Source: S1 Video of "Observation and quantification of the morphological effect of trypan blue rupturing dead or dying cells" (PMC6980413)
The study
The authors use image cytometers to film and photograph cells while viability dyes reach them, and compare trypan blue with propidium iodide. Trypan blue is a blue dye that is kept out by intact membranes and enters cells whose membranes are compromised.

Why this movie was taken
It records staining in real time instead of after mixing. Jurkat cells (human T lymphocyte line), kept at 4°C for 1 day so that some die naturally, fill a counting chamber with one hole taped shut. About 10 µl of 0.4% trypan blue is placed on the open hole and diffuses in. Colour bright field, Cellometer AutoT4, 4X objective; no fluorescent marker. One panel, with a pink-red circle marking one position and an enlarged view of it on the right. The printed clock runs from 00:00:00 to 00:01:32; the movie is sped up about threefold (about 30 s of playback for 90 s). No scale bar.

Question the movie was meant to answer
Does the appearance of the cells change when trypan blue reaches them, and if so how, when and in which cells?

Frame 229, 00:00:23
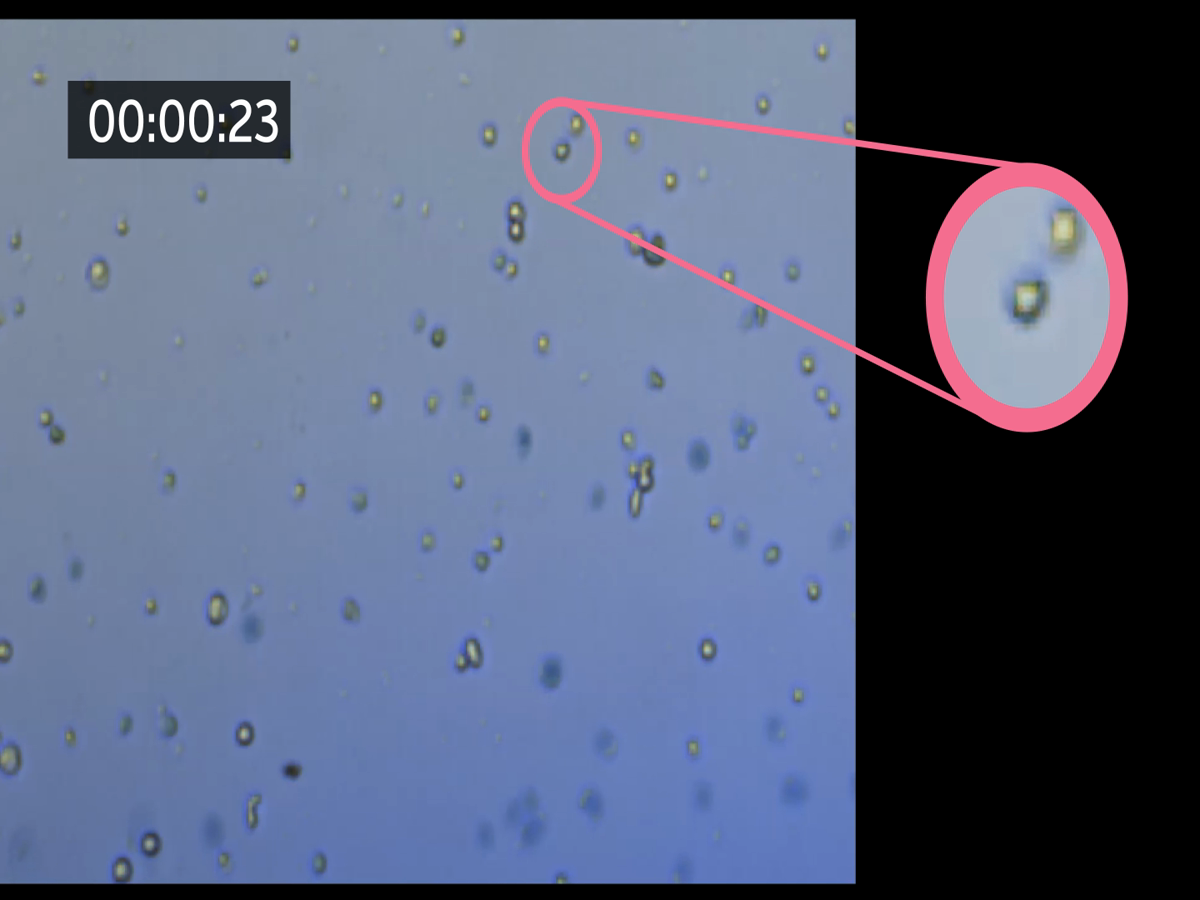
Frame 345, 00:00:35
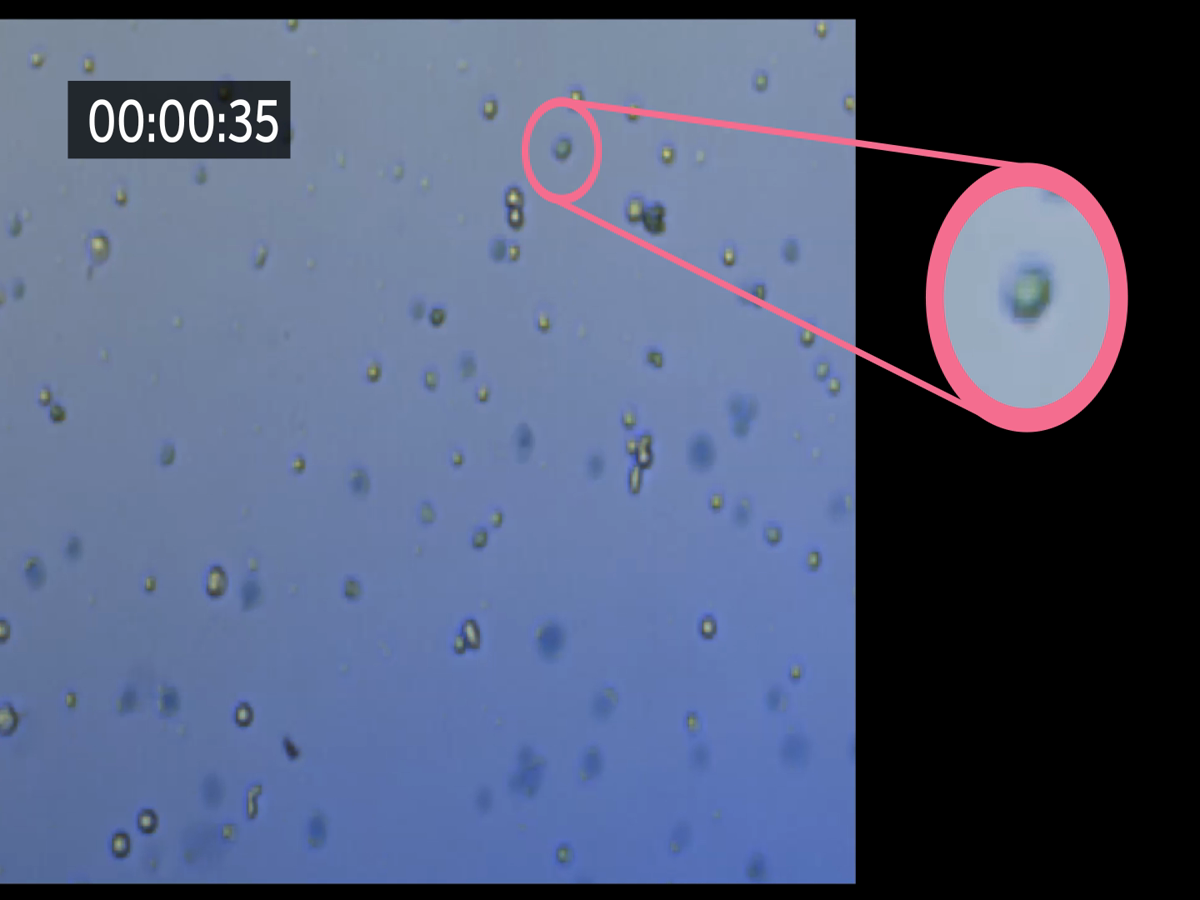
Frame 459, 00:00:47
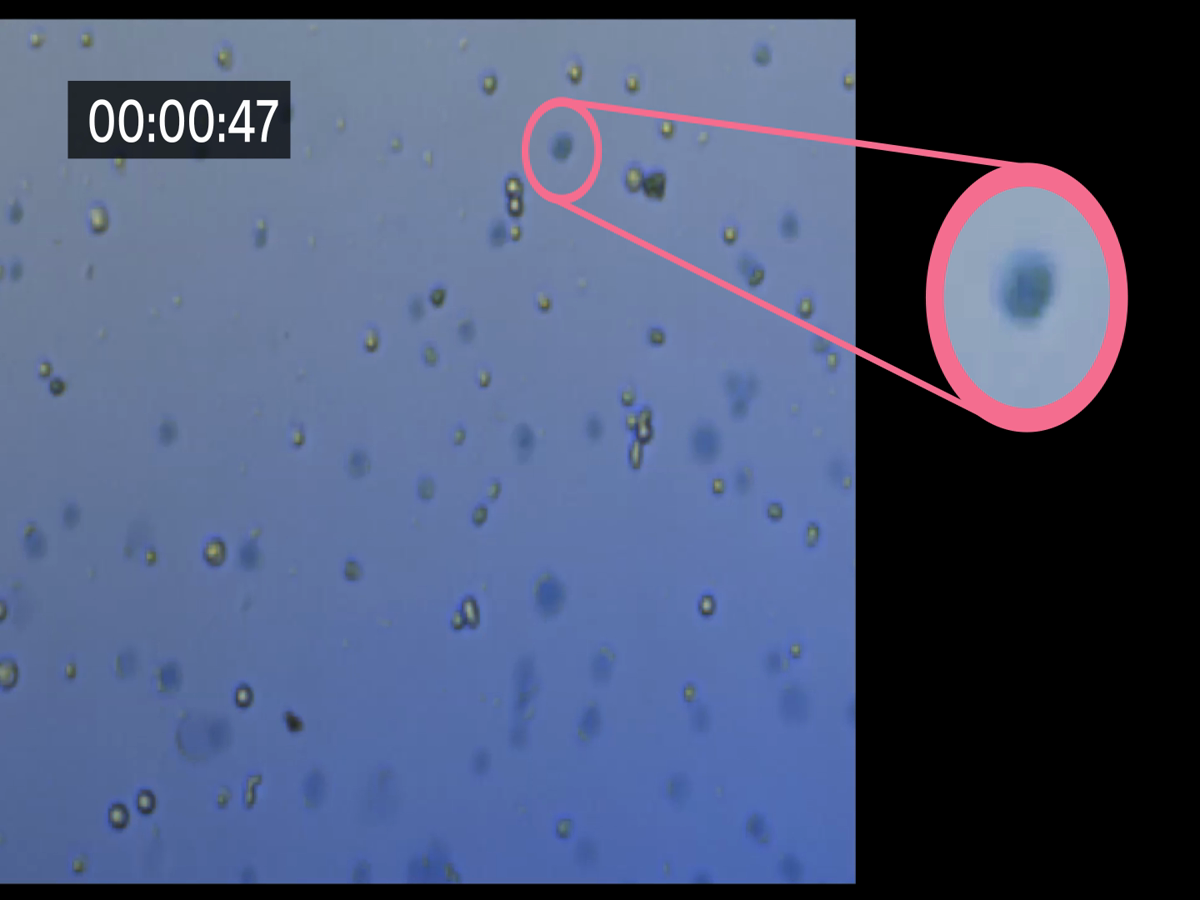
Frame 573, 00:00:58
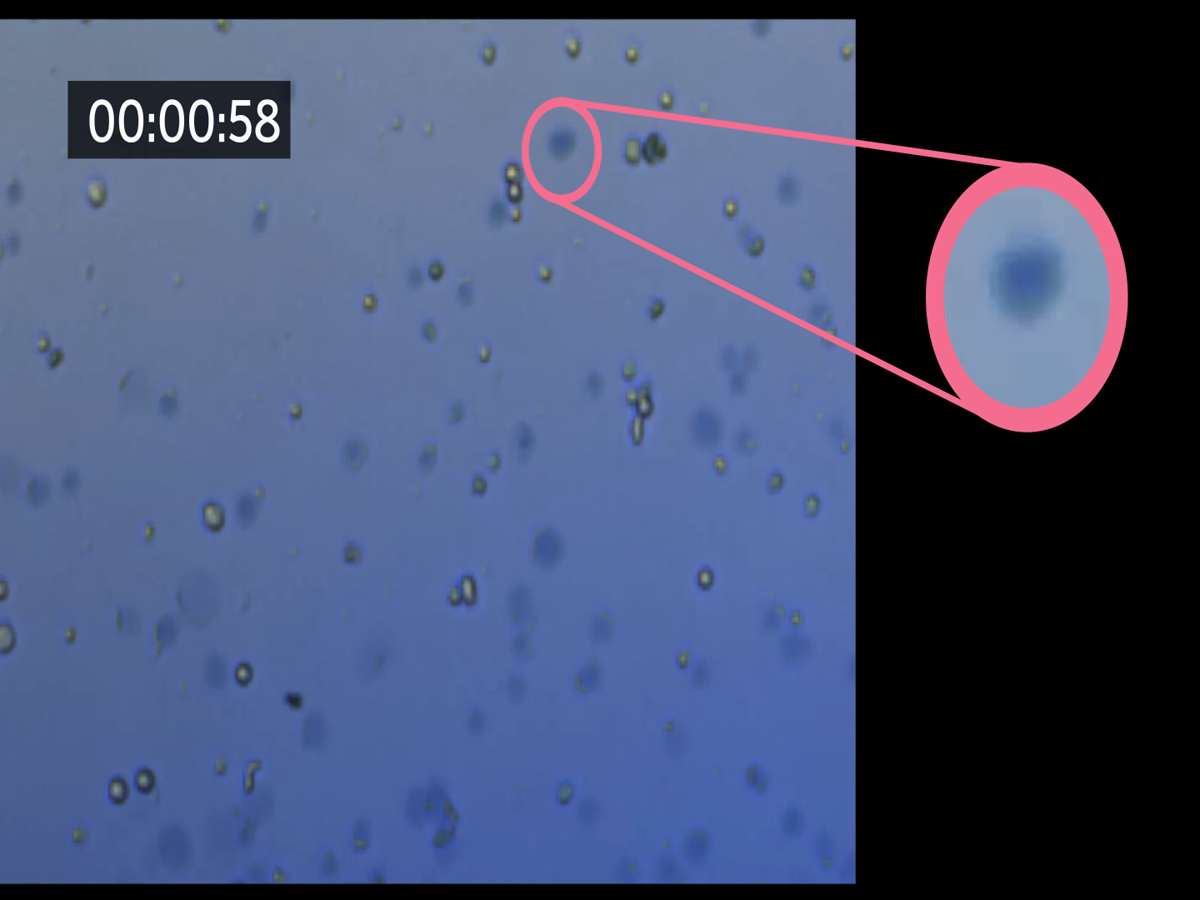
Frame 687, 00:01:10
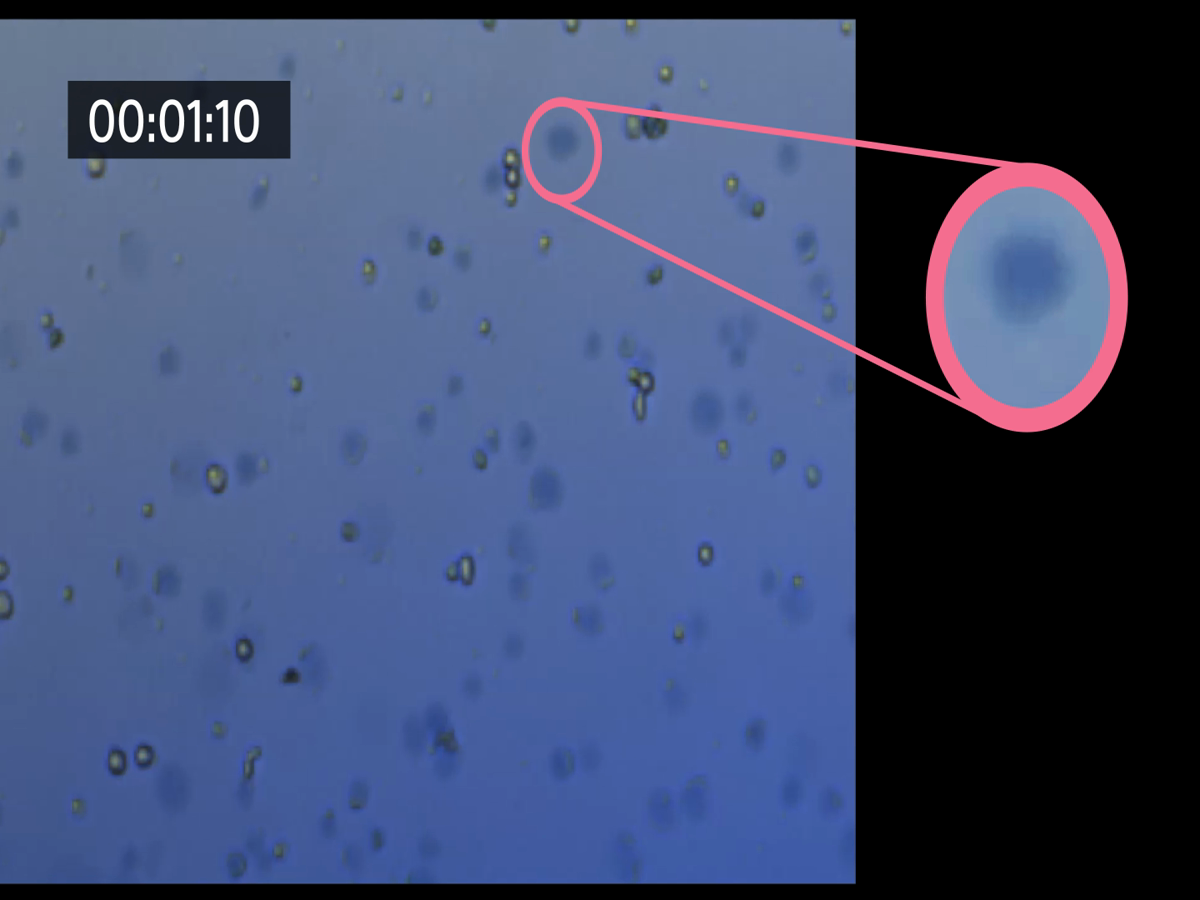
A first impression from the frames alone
Leaky cell loses refractive contrast, then concentrates dye, then spreads into a broad diffuse body. Seen: the bright centre dulls from about 25-27 s. The cell is dye-dark by about 43-47 s, and most of the broadening comes after that, while the medium around it is still lightly tinted. It stays in place, so movement to another depth is a weaker explanation than for drifting cells. Established: trypan blue is excluded by intact membranes and binds protein inside leaky cells. Inference: permeability comes first and structural collapse later, so the dye may change the size and outline of the dead cell it marks. The movie has no dye-free control, so it does not show that the dye causes the collapse.

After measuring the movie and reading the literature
Trypan blue stains dead cells, then swells them
In the circled dead cell, and in two of three other stained cells followed in the same movie, the bright centre is replaced by blue dye and most of the spreading comes afterwards, as the authors' own paper already shows.

What is untested comes first. No movie has dye-free vehicle, a focal stack, or a label for membrane, nucleus or prior leakiness. The movies show a sequence, not its cause.

The sequence is there. The circled cell's centre falls from 1.10 of background to below background at about 26 s and is darkest at about 51 s, while its half-maximum radius stays near 10-11 px. It then widens from 10.0 to 17.3 px. Of four stained cells followed in this movie, three broaden mainly after darkening; one stains weakly and never expands. Three were picked by hand, so this is no population rate.

Strict order is less secure. A cruder area measure puts about half the growth before 46 s, and in the 10X time-lapse one cell already grows while still darkening. Swelling also thins the body, so peak darkness may itself mark the start of swelling. 'Mostly afterwards' is the safe wording.

Focus is the main artefact to exclude. The cell drifted a few pixels. A nearby doublet lost only about a tenth of its edge sharpness late. At 10X two isolated cells grew 1.95- and 1.65-fold in outline area beside crisp neighbours, and in another movie blue bodies emerge beside remnant shells. Physical swelling is the better reading.

Later fading does not show dye loss: corrected for the darkening medium, the centre is flat.

Cause is only partly supported. Three of three heat-killed stained cells kept their area within about 6%, so staining alone does not mimic growth; boiling may also stiffen cells. Propidium iodide cells look unchanged, but my automatic tracks do not separate them from trypan blue: median ratio 1.11 in 20 iodide tracks against 1.05 in 12 stained trypan blue tracks, of which only three exceed 1.4. Merging cells spoil that measure, but it gives no support for general expansion. The iodide movie also lacks fluorescence showing that its cells were leaky.

All this is the paper's message. Its title says trypan blue ruptures dead or dying cells, its text describes this movie as cells becoming large diffuse objects, and S3 Fig prints this very cell at five stages. The authors propose water influx, with salt and sucrose series. What is left as new is a small timing measurement. Whether chromatin, protein or the whole cell swells is open; propidium iodide fills the marked diffuse objects in Fig 3a, which does not decide. The observation is genuine, already published, and scored low.

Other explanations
1. Depth change/defocus (about 0.1). For: 4X blob, 5.6 px drift, no z-stack, doublet about 10% less sharp late. Against: doublet otherwise sharp; growth at 10X beside crisp neighbours.
2. Medium darkening or dye halo mimics size (about 0.05). For: background red 141 to about 85. Against: one unstained cell keeps its radius; 3 of 3 heat-killed stained cells keep area.
3. Swelling real but not caused by the dye molecule: vehicle, flow or ongoing necrosis (about 0.2). For: no vehicle control; automatic area ratios do not separate PI from dye; one stained cell does not expand. Against: cells expand after their own staining; PI movie looks unchanged by eye.
4. What swells, within the main explanation: whole cell by water influx versus nucleus/chromatin. PI fills the diffuse body in Fig 3a, which does not decide.

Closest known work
PMC6980413 (opened): the source paper and nearest result; same cell, same transformation, same conclusion. Left as new: only a per-cell timing measurement (most growth after darkening, 3 of 4 S1 cells), already visible in its S3 Fig.
PMC8769294 (opened, passages): trypan blue absorbance in Jurkat cells; killing method changes uptake; no time-lapse swelling in the passages read.
PMC3167804 (abstract only): dye entry through toxin pores into viable cells; no swelling claim seen.
PMC2947519 (abstract only): RanBP7 decondenses sperm nuclei; no trypan blue.
The authors' earlier diffuse-cell study (their ref 13) was not opened.

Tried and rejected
Threshold area in the circle: neighbour contamination before 24 s and the bright-centre hole; centred radial profiles preferred, cruder result still reported. Fixed-template tracking slipped on 'roundR', and the a check doublet radius mixed two cells; discarded. Automatic linking merges touching cells (area jumps up to 7x): not used as proof, but its result against general expansion is reported. Blue-pixel counts in S3 insets (162 to 665, 391 to 622) dropped as a size measure because they also rise with staining; outline area used. Inset magnification was checked only to frame 601 through a refractile neighbour (1158 to 1171 px), which later merged with another object. First linking run returned nothing. Dye or protein loss unproven: display gamma and stray light prevent true absorbance.

